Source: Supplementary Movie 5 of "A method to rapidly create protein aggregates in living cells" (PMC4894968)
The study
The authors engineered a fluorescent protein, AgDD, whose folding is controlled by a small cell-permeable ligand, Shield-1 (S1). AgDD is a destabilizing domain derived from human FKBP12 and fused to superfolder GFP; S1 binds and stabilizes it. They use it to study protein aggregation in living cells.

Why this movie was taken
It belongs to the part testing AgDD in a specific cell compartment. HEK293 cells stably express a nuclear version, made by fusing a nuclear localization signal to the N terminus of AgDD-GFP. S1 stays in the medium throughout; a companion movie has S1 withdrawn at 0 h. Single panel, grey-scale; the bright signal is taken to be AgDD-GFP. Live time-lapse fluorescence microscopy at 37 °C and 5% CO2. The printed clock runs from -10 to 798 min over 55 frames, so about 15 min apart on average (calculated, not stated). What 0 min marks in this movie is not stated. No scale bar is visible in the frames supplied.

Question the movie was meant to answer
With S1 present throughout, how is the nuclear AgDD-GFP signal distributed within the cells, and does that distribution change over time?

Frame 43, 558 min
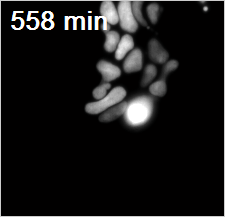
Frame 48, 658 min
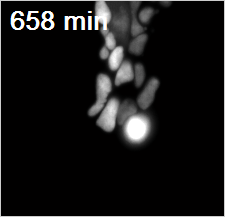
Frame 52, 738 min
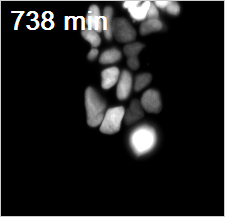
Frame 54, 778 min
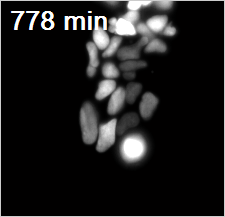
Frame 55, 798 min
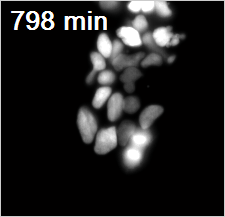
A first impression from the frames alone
The highest-expressing cell stays rounded for about five hours, then becomes two bodies. Seen: nuclear lobes vanish by 498 min, the cell rounds up, remains one saturated sphere through 778 min, and is two similar bright bodies with dense cores at 798 min. The other divisions took roughly one hour from dispersal to new nuclei. Inference: prolonged mitotic arrest ending in division, possibly linked to very high reporter load, nuclear damage or light exposure. A dying cell splitting in two remains possible because the movie ends at that frame.

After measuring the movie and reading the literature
Brightest cell stays round for almost five hours
In a control movie one cell, the brightest, rounds up and stays round for almost five hours, while three neighbours each took 40-80 minutes to divide; it is two joined bodies only in the last frame, so a very slow division is more likely than death but is not proven.

What this movie cannot settle comes first. There is no chromatin or death marker, the cell's core is clipped at 255, and filming stops at the frame where it becomes two bodies. Mitosis is therefore an inference, from one cell.

In an ordinary division here the nuclear envelope opens, the reporter spreads through the cell and dims, then gathers into new nuclei. Three of three cells measured show exactly three dispersed frames, so 40-80 min. One looks multipolar.

The brightest cell differs. Its nucleus is lobed from about 158 min and later has a satellite lobe on a bridge. At 478 min the lobes are still sharp, but a faint halo shaped like the whole cell surrounds them. By 498 min the lobes are gone. It is then one body in 15 of 15 frames to 778 min. At 798 min there are two near-equal cores, 15.9 px apart, with a bridge. The first reader's description holds, with two refinements: leakage starts at 478 min, and the cell is drop-shaped until about 558 min. The event lasts 280-320 min, 3.5 to 8 times the neighbours' range.

The best reading is a very long mitosis that reached segregation as filming ended (about 0.55). The onset resembles the ordinary divisions. The outline stays smooth and clipped signal does not fall. The final spacing matches an ordinary anaphase, 15.6 px, and both cores are elongated across their axis, which blurred and clipped round discs do not reproduce.

Several measurements go against it. The other mitotic cells become large and dim, about threefold dimmer in the one measured, while this cell stays compact and above 255. Its >200 area is no larger than its earlier nucleus. Rounding and death with a final split (about 0.27) and an intact nucleus lifted out of focus (about 0.13) remain open. Whole-field focus drift and repeated frames are excluded.

The cause is untested. High reporter load is attractive only because this cell is the brightest. In Movie 1 a very bright round cell became two bodies in about 1-2 h, though that reporter is not nuclear. None of the three other movies opened shows a five-hour round cell; three were not opened.

The passages of the paper that were read describe only diffuse nuclear signal. The last panel of Fig. 3b, at 8 h, shows the cell already drop-shaped, without comment, and the row ends there. Light is known to lengthen mitosis, though about 1.5-fold in the paper opened. This is one probable, unproven example of a known kind, of low interest.

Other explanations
1. Dying or pre-apoptotic cell that rounds, partly detaches and finally breaks in two: about 0.27. For: compact, blurred, hours without visible change, distorted nucleus beforehand, fragmenting cells elsewhere. Against: smooth outline, two near-equal halves, no small fragments, no fall in clipped signal.
2. Rounding with the nucleus intact, lifted out of focus, then seen two-lobed again as it was before 478 min: about 0.13. For: the >200 area (about 310-415 px, frames 41-54) is no larger than the earlier nucleus (490-615 px, frames 1-20). Against: at 498-538 min signal fills the pointed cell body, so the envelope leaked.
3. Artefact (stage focus, repeated frames, overlapping cells): under 0.05. Neighbouring nuclei stay sharp in the same frames, no frame is repeated, the track is clear.
High reporter load as cause: cannot tell; the one bright comparison cell (Movie 1) does not support it, though that reporter is not nuclear and rounding itself raises brightness.

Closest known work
Nearest opened: PMC10620154 (passages). Same: mitosis lengthened during fluorescence imaging; strong light lengthens it in RPE1 cells, 19.8 to 28.8 min on average. Differs: about 1.5-fold in a population with labelled chromatin and controlled light, against at least 3.5-fold in one cell with neither. Left as new: only one probable, much longer, unexplained example in a HEK293 nuclear-reporter line.
PMC3006339 (opened by word search, no passage matched; abstract): long drug-induced arrest ending in death or slippage. Differs: no drug of this kind here.
PMC11648907 (opened by word search, no match for mitosis): later agDD-GFP work.
Not opened, abstracts only: PMC2719800 and PMC13325660 (multipolar mitoses), PMC12550545 (review of mitotic duration).
No paper was found that links NLS-GFP or AgDD level to mitotic length; the searches were few and cover titles and abstracts only.

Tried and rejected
Disc and sphere fits to the clipped body gave amplitudes 253-641 and radii 12.5-17.2 px depending on model: not reliable. Area at one low threshold inflates a clipped, blurred object. Clipped sums only rule out a large loss of signal. The sum of the final pair (172,650 against 165,132 one frame earlier) includes neighbouring nuclei and was not used. Automatic separation of chromatin patches worked for the ordinary anaphase at 298 min but not reliably for the one at 698 min, where the clock lettering and neighbours merge. Automatic nuclear sizing failed because nuclei touch. Brightness against duration was not plotted: three unclipped divisions and one clipped cell. Sizes are in pixels because the movie has no scale bar.

